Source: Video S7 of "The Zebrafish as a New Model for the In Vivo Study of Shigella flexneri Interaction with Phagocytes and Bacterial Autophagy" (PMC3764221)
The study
The authors inject Shigella flexneri into zebrafish larvae kept at 28°C, follow the infection and the larvae's survival, film how the bacteria interact with phagocytes and other host cells, and test the role of autophagy.

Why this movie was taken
It is part of the live imaging of bacteria and host cells near the injection site. A 72 hpf lyz:dsRed larva (neutrophils red) received a sublethal dose of wild-type GFP-Shigella (green) in the blood and adjacent mesenchyme of the caudal area. Macrophages and muscle are not labelled. Single panel, rostral to bottom right, dorsal to top right. White outlines added by the authors delimit muscle fibres; yellow arrows point to neutrophils. Confocal projection of 4 planes, 2 µm apart, one frame about every 2 min 28 s. The clock starts at 0, about 7 h after injection, and runs to 9 h 06 min. Scale bar 10 µm.

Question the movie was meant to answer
How do the bacteria, the outlined muscle fibres and the neutrophils behave over time, and do they interact?

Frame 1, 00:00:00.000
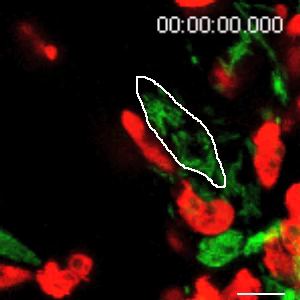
This is a contest in the tail of a living larva between *Shigella*, the host cells it can invade and the neutrophils that hunt it. In work on cultured epithelial cells, *Shigella* uses its type III secretion system to enter cells, breaks out of the vacuole and multiplies in the cytosol, where autophagy may target it. Neutrophils crawl through tissue, engulf bacteria and kill them in phagosomes. The film asks whether muscle fibres harbour bacteria and whether neutrophils can reach those bacteria.

About 7 h after injection, infection is established and neutrophils have gathered, most densely on the rostral side. The outlined fibre holds many GFP-*Shigella* as rods and a mesh of signal around darker gaps, which suggests bacteria spread through its interior, although the thin projection cannot exclude some lying on its surface. More bacteria lie in the tissue just rostral to it. One neutrophil is stretched along the fibre's flank, and another curves around bacteria near its rostral tip; neither is clearly inside. The dark, round spots in several neutrophils are probably vacuoles or nuclear lobes. A dense bacterial mass, about 9 µm wide, may fill an unlabelled cell, perhaps a macrophage. Signal overlap in the rostral cluster could mean engulfment or simply stacked cells.

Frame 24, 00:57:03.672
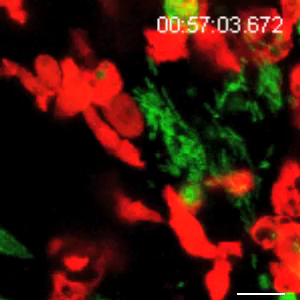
Neutrophils clear the bacteria they can reach, while those in the fibre persist. Within about 10 minutes neutrophils swarm over the dense bacterial mass rostral to the fibre. By 20 to 37 minutes a compact, rounded bacterial load sits inside neutrophil signal and then moves with a crawling cell, which favours engulfment over simple overlap. The neutrophil may have eaten a bacterial clump or a whole infected cell. A loaded neutrophil drops from the thin imaged volume at 47 minutes but is back at 49 to 54, beside the fibre's rostral tip, its load still bright. Digestion is therefore not yet evident. By 0:57 the round cluster at the tip has less dsRed around it, so its carrier has probably shifted out of plane or let it go.

The fibre's *Shigella* instead form a denser, brighter array of rods along its long axis, consistent with intracellular multiplication, though a focus shift could contribute. Neutrophils crawl along its ventral flank without visibly emptying it, probably because the muscle membrane shields the bacteria. At its caudal end one neutrophil becomes a smooth, dimmer ovoid by 0:49 and hardly moves afterwards, perhaps injured.

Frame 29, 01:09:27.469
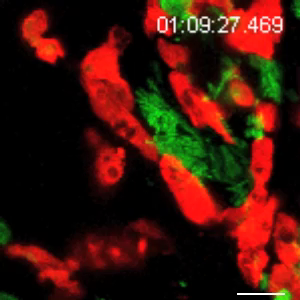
Neutrophils keep handling accessible bacteria but do not empty the infected fibre. Within 2.5 minutes, a neutrophil beside the fibre's rostral tip cups a compact, round bacterial load. This is possibly the cluster seen there before, either regaining its carrier in the plane or passing to another cell. By 1:02 both load and carrier have left the imaged volume or faded, so killing is not shown. Near 1:07, another load overlaps a rounded neutrophil among the dorsal bacteria.

From 1:02 to 1:04 a neutrophil overlaps the fibre itself, then by 1:07 its signal lies along the ventral flank. The *Shigella* array beneath remains dense, so this was probably crawling over the surface, not entry or bulk phagocytosis; intact muscle membrane may still conceal most bacteria. Just dorsal, a dimmer parallel array of rods becomes clearer, perhaps a second infected fibre. By 1:09 neutrophils line both flanks and the rostral end, consistent with continued attraction by bacterial products or damage signals.

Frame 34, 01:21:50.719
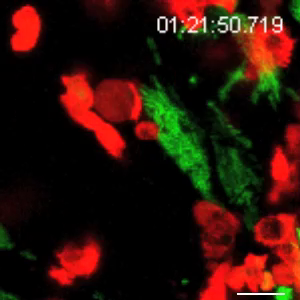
Neutrophils disengage from the infected fibre without clearing it. The cells lining its ventral flank have largely left by 1:12, and the *Shigella* array beneath is still dense, which supports the earlier reading that they crawled over the surface. By 1:19 the authors' outline excludes the dimmer dorsal array of rods, strengthening the case for a second infected fibre. A dark gap separates the two arrays by 1:21, perhaps from fibre shrinkage or tissue shift.

Beside the fibre's caudal end, the smooth neutrophil that had already stopped moving is now a dim sphere about 9 µm wide. Its dsRed declines slowly while its neighbours stay bright, so swelling with leakage of cytosolic protein would explain it and it may be dying, though it could simply be resting. It holds no obvious bacteria. Active neutrophils press against it repeatedly, spreading over it at 1:14 to 1:17, and a thin crescent hugs its fibre-facing edge at 1:21. They are perhaps probing or scavenging a damaged cell, but none has removed it yet.

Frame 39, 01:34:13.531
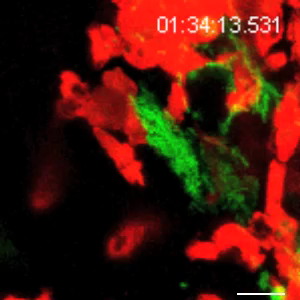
Neutrophils return in force, so the disengagement noted earlier was only temporary. Individual cells first make brief visits: one lies along the fibre's ventral flank at 1:24, another overlaps its caudal tip at 1:29, and both are gone by the next frame. Between 1:29 and 1:34 neutrophils pack into a mass more than 20 µm across, caudal and dorsal to the fibre. In other work, dying neutrophils and LTB4 relay drive such swarms; here the trigger is unknown.

A neutrophil also covers the dorsal array from 1:26 to 1:29, then leaves by 1:31 with rods still present. The main array stays dense too, again favouring contact without bulk clearance.

Beneath the swarm, bacteria now rim a dark, round space about 9 µm wide, possibly an unlabelled cell. The dim sphere persists despite repeated contacts, with a small dark spot inside. By 1:34 neutrophils surround it and blur its edge, but engulfment is not established.

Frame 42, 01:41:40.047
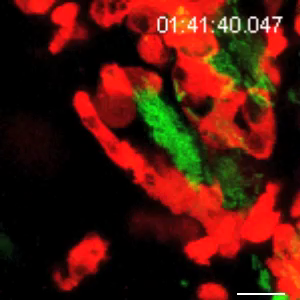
Neutrophils shift from one swarm to several targets around the infected muscle. The caudal-dorsal mass loosens into separate, vacuolated cells by 1:36. Meanwhile, a neutrophil presses onto the fibre's rostral tip, its signal overlapping bacteria. By 1:41 more cells have joined along the ventral flank and around the rostral end in a nearly continuous chain almost 40 µm long. Loose rods at the tip are no longer visible, so they may have been eaten or simply covered. The main array stays dense, still consistent with protection inside the fibre.

The bacteria-rimmed space dorsal to the fibre changes more. Neutrophils encircle it by 1:39 and occupy much of it by 1:41, leaving the bacterial rim broken and overlapping their signal. They may be dismantling an infected, unlabelled cell, or crawling across its plane.

The dim sphere reappears with a clean edge at 1:36 and remains uneaten at 1:41, so the earlier crowding was contact, not completed engulfment.

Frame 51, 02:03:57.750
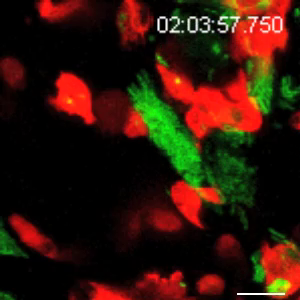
Neutrophils dismantle the loose bacterial population dorsal to the fibre while the fibre's own load survives. The ventral chain breaks up from 1:44 and only scattered visitors remain by 2:03, yet the *Shigella* array stays dense. With the caudal end uncovered, parallel rods fan out like bristles, perhaps aligned by myofibrils, or emerging where the fibre is damaged.

Dorsally, a neutrophil is stretched into a ring around a dark space about 6 µm wide by 1:44 to 1:49, probably a large vacuole. At 1:54 another encloses a rounded bacterial load, and at 1:56 to 1:58 a neutrophil holds a dimmer round one, consistent with phagocytosis. By 2:03 much of this area contains few bacteria, which favours removal, although cells leaving the plane could contribute. A compact, aligned array farther dorsal persists, perhaps in another fibre.

Rods are visible again near the rostral tip, so some may only have been covered earlier. The dim sphere fades further but remains uneaten.

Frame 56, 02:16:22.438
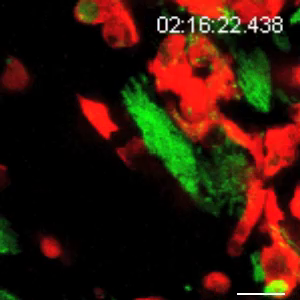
Neutrophils keep stripping bacteria from around the fibres, and the probable dying neutrophil finally disappears. Its dim sphere is intact at 2:06. At 2:08 two bright neutrophils with bacterial signal reach it, at 2:11 one curves along the fibre-facing side of its position, and no sphere remains by 2:13. They may have cleared the corpse, but it could have burst or left the plane.

Dorsal to the main fibre, neutrophils regroup from 2:11 into a vacuolated mass by 2:16. Specks of bacterial signal lie within it, consistent with phagosomes holding broken-up bacteria. Near the caudal edge, a round load about 4 µm wide sits within a neutrophil rim from 2:11, favouring uptake. Elongated neutrophils now border the loose bacteria at the fibre's rostral end.

One neutrophil flattens along the dorsal array at 2:06 and leaves by 2:08, with the rods still there. Both aligned arrays persist, which again suggests that muscle membrane shields them.

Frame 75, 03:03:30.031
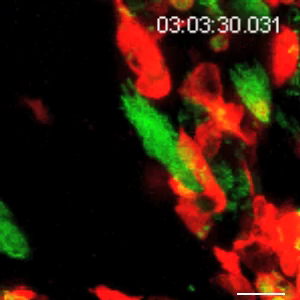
Neutrophils concentrate their attack between the main fibre and the compact array farther dorsal, stripping accessible *Shigella* while those two arrays survive. At 2:23 several swarming cells contain bright, rounded bacterial loads, strong evidence of phagocytosis. The dimmer array beside the main fibre, read earlier as a possible second infected fibre, is what gives way. It covers about 100 µm² until 2:28, thins once neutrophils push into it from 2:33, and is reduced to small clusters by 3:03, although overlying neutrophils hide some. If these rods were inside muscle, that host cell no longer protected them.

The main fibre is contacted repeatedly. One neutrophil wedges along its dorsal flank at 2:31, and by 2:48 a large group overlaps much of its rostral half. The array is dense again at 2:56, so this was mainly coverage, not bulk uptake. By 3:03 neutrophils lie along its rostral flank and tip. The farther dorsal array likewise survives overlap at 2:31 and 2:38, with renewed overlap at its rostral tip now.

Some neutrophils become thin dsRed rims around dim, rounded interiors about 5 µm wide by 2:48 to 3:03. These may be large phagosomes after digestion, or swelling in damaged cells.

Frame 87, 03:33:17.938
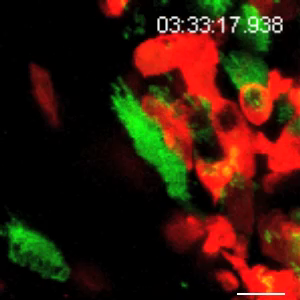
Neutrophils press hard on both remaining arrays, but neither gets smaller. On the dorsal array, brief contacts come first: overlap at its rostral tip is gone by 3:06, returns from 3:11, and a neutrophil strip lies along it at 3:18. By 3:23 its rostral end surrounds a rounded pocket, and from 3:28 a neutrophil forms a ring around a mottled bacterial load there. By 3:33 that cell is sharply defined and the load within it is dim, yet the array still measures about 13 µm long, as it did at 3:03. The neutrophil has therefore closed over the end of the array, perhaps trying to engulf it, without visibly consuming it. Continued protection by the host membrane, or a target too large to swallow, would both fit.

Neutrophils also swarm between the arrays and hug the main fibre's dorsal flank from 3:13, yet its *Shigella* stay dense.

Ventrally, an infected cell whose tapered end was visible before extends well into view by 3:06, its bacteria packed around dark, round spaces, probably vacuoles or nuclei. No neutrophil attacks it up to 3:33, although neutrophils are massed on the other side of the main fibre.

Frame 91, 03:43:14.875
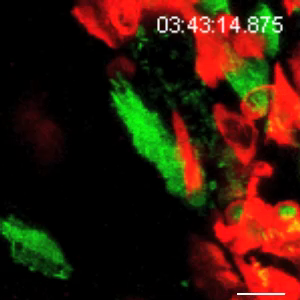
Neutrophils leave the space between the arrays, having thinned its *Shigella* without sterilising it. The swarm loosens from 3:38, and by 3:43 faint, scattered rods are exposed where cells had been packed. These may be survivors, or debris that keeps its GFP for a time. Meanwhile, rostral neutrophils hold compact round loads 3 to 4 µm wide, again consistent with phagosomes.

The neutrophil at the dorsal array's rostral end stays put for 10 minutes, its thin dsRed rim around bacterial signal that remains bright and adjoins the array. The array is no shorter, so this cell is more likely cupping its end, or stalled on a target too large to swallow, than feeding.

The ventral infected cell now draws attention too: a neutrophil overlaps it at 3:35, mostly withdraws by 3:38, and leaves its bacteria in place. The main fibre likewise stays dense while a spindle-shaped neutrophil lies along its dorsal flank.

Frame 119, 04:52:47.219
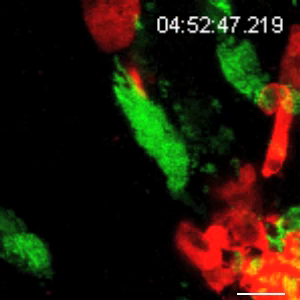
Neutrophils gather rostrally around a newly exposed bacterial mass, while the infected fibres keep their *Shigella*. At 4:42 a bright, ragged mass more than 10 µm across lies uncovered rostral to the main fibre, where only small clumps showed one frame earlier. Neutrophils overlap its edge by 4:45 and cover it by 4:48. An infected host cell probably broke open there, although the mass could have moved into the plane.

Before that, some phagocytes appear to pay for what they ate. A rostral neutrophil with a compact bacterial load rounds up by 3:55 as its dsRed dims, and by 4:18 to 4:30 the load has blurred into a weak, diffuse glow, suggesting bacterial breakdown in a dying cell. An adjacent neutrophil still contains distinct rods at 4:05, so uptake does not guarantee rapid killing. At the main fibre's caudal end, another neutrophil is smooth, dim and about 12 µm wide by 4:52, possibly swelling.

The main array stays dense through brief contacts and its area hardly changes, so net bacterial growth has slowed or stopped. The ring-shaped neutrophil still clasps the dorsal array after more than an hour without clearly shortening it, which favours a stalled attempt at engulfment.

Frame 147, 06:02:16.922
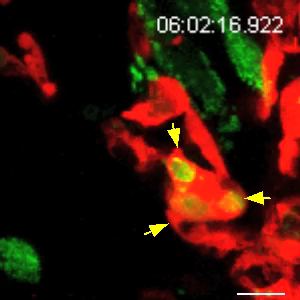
The main fibre's protection fails abruptly, and *Shigella* break out of its outline before neutrophils are seen on that flank. After more than four hours as a dense, smooth-edged array, its population begins to spread at 5:40 to 5:45, and by 5:47 rods project from the ventral flank. Its area rises from about 167 to 200 µm². Vacuolated neutrophils wait within a few micrometres of the rostral tip, but none touches the ventral flank until 5:49. So the fibre probably ruptured from within, releasing bacteria and damage signals, though neutrophils near the tip or an unlabelled macrophage may have helped.

The response is fast. The neutrophils arrowed by the authors press onto the lobed flank at 5:49, cut across the array at 5:52 and hold rounded loads by 5:55. By 6:02 the array is gone and neutrophils fill much of its place with loads about 5 µm wide, strong evidence of phagocytosis. Loose clusters remain caudally. The ventral infected cell stays visible, which argues against simple loss of focus.

This fits the idea that intact muscle shields bacteria, but only temporarily. The ring-shaped neutrophil had released the dorsal array by 5:05, leaving it largely intact. A dim fibre edged with bacteria becomes visible beside the main fibre by 5:55.

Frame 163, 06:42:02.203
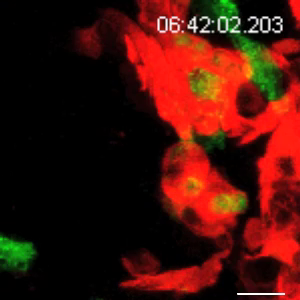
Neutrophils converge on a second infected fibre in a sudden swarm, after a quiet spell in which those that fed earlier stayed put. This fibre, outlined by the authors at 6:34 beside the dorsal array, is dim inside, with *Shigella* mostly along its edges. Its signal dips near 6:27 and then partly recovers, which fits focal drift better than bacterial loss. At 6:37 the arrowed neutrophils meet its caudal part, at 6:39 one holds a round bacterial load about 6 µm wide, and by 6:42 a mass nearly 30 µm across covers most of the fibre. This favours uptake. Breakdown of the fibre may have triggered the attack, but no break is visible beforehand, and coverage could also hide remaining bacteria.

The loaded neutrophils from the main fibre round into a tight cluster by 6:09 and barely move afterwards. One load dims from 6:22 and another shrinks to about 4 µm, consistent with digestion; the immobile cells may also be overloaded or dying.

The loose caudal bacteria disappear by 6:14, just after a neutrophil overlapped them. The ventral infected cell survives a brief visit, and the dorsal array persists despite renewed contact.

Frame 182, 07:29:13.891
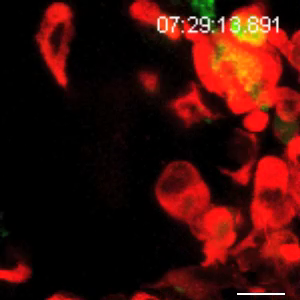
Neutrophils finally overwhelm the dorsal array, the longest-lasting *Shigella* niche, which the authors outline as a muscle fibre at 7:09. At 6:56 they overlap it, but by 7:06 to 7:09 it is exposed again, dense and smooth-edged, so that was another contact. At 7:11 the two arrowed neutrophils wrap both its flanks, and by 7:17 dsRed covers nearly all of it. By 7:29 a mass about 18 µm wide encloses it, with the bacterial signal patchy and mixed with dsRed. This favours engulfment, though coverage could still mimic it. Unlike the main fibre, it shows no bacteria spilling out first, so membrane failure here is a guess. A bright, rounded load at its caudal side and a remnant of array beyond show that bacteria remain.

The swarm on the second fibre breaks up by 6:56, leaving neutrophils with compact loads but no recognisable fibre population, which supports uptake over mere coverage. Loads in the older rounded cluster have dimmed almost away, consistent with digestion.

The ventral infected cell, by now only partly in view, turns lumpy at 7:21 with specks around it and is nearly gone by 7:27, while no neutrophil in view touches it. It probably burst; one passes its site at 7:29.

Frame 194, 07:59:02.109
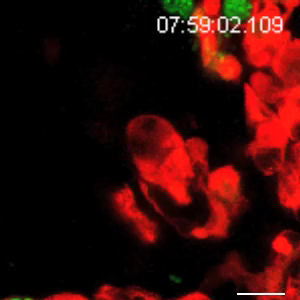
Neutrophils break up the dorsal array, so the enclosure noted earlier was real attack rather than coverage alone. The swarm shifts and loosens between 7:34 and 7:44, exposing a ragged fringe of *Shigella* around bright, rounded loads. By 7:59 no aligned array remains at its former site, only a slender neutrophil with overlapping bacterial signal. Farther caudally, two compact bacterial masses about 6 µm wide show little dsRed. They may lie in unlabelled macrophages, in phagocytes that have lost dsRed, or in surviving host cells. A neutrophil with a bright load passes through the caudal tissue at 7:47 to 7:49 and is gone by 7:52, so some bacteria may be carried away rather than killed on site.

In the older cluster, one load is now barely visible, consistent with digestion. Its dim, swollen neighbour persists; others crowd it from 7:52, and a thin dsRed rim then encloses a dark space about 14 µm long, perhaps a giant vacuole or an unlabelled cell being wrapped. A lone rod nearby stays uneaten.

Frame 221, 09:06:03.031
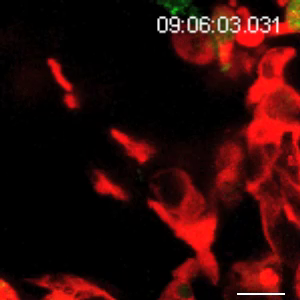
Neutrophils have almost cleared the imaged muscle region, and their work shifts from attack to digestion and clean-up. No aligned *Shigella* array reappears. The lone rod is gone by 8:11 with a neutrophil beside its site, perhaps eaten. At the dorsal-caudal edge, the two compact bacterial masses become ragged and granular, consistent with breakdown. From 8:04 neutrophils there hold speckled, rounded loads, and some signal still lies outside them at 9:06, so clearance is incomplete.

In the older cluster, the last load dims to a trace and its neutrophil fades by 9:06. The swollen neutrophil survives repeated contacts and keeps a dark, vacuole-like interior. The 14 µm space beside it is gone by 8:06, so it was short-lived.

Slender, motile neutrophils keep passing through the bacteria-poor caudal and ventral tissue, as they had before 8:00, perhaps patrolling or dispersing between fibres. Overall, muscle sheltered *Shigella* for hours, but neutrophils engulfed much of what it lost.

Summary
*Shigella* survives for hours inside host tissue that neutrophils touch but do not readily empty, and it is engulfed once it becomes accessible. At 0:00 (about 7 h after injection) the outlined fibre holds a loose mesh of bacteria. This becomes a dense array of aligned rods that grows from about 100 to 155 µm² between 0:52 and 2:18, suggesting multiplication, then changes little for three hours. Neutrophils swarm, disperse and return, stripping bacteria around the fibres between about 1:40 and 3:45, including a dimmer array alongside, while the main array remains dense. At 4:42 a bacterial mass is exposed rostrally and covered within minutes. From 5:40 to 5:47 the main array spreads and rods project from its ventral flank before any neutrophil is seen there. By 6:02 neutrophils at its site hold compact loads. The second outlined fibre is swarmed at 6:37 to 6:42, and the dorsal fibre is wrapped at 7:11 and gone by 7:59. The ventral infected cell breaks up at 7:21 to 7:27, at the edge of view. Loads then dim, consistent with digestion. Visible bacteria outside neutrophils fall from roughly 350 µm² at 5:47 to about 10 µm² at 9:06, when residual signal persists at the dorsal-caudal edge.

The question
The movie answers much of it, above all on the sequence. Bacteria accumulate in the outlined fibre (0:00, 1:34), then hold steady, and neutrophils repeatedly contact it without removing the array. The fibre's outline fails first (5:40 to 5:47); the arrowed neutrophils reach the broken flank at 5:49 and carry rounded loads by 5:55 to 6:02. That is the clearest evidence that they engulf bacteria, and perhaps fibre debris, after the fibre breaks down. So all three interact. The other two outlined fibres show uptake but no visible break beforehand. No membrane is labelled, so rupture is inferred. The movie does not show what breaks the fibre, whether engulfed bacteria die, or what macrophages do. Neutrophils lay close to the main fibre's rostral tip and may have contributed. The thin projection also allows cells and bacteria to leave view.

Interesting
1. Infected host cells lose their bacteria at different times, and neutrophil contact alone does not predict when: the main and dorsal fibres outlast many contacts, and the main fibre breaks on a flank where no neutrophil is visible. A bacterial-load or membrane-damage threshold could set the timing. The staggering is clear; its cause is uncertain. Label muscle membrane, add a dye that enters ruptured cells, and deplete neutrophils to see whether fibres still fail.

2. *Shigella* rods align with the fibre axis and fan out at its end (1:34, 3:03). Myofibrils may constrain their growth or movement. I am fairly sure of the alignment, unsure of the mechanism. Image labelled sarcomeres with wild-type and *icsA* mutant bacteria, which cannot spread by actin-based motility.

3. Some neutrophils become dim, swollen or ring-like around dark interiors (1:34, 3:03, 9:06), and some with loads stop moving. The smooth cell beside the main fibre lost over half its dsRed between 0:49 and 2:06 while neighbours stayed bright. This could be digestion in giant vacuoles, overload or death. The shapes are clear, but their meaning is not. Combine single-cell tracking with phagosome-acidification and cell-death reporters.

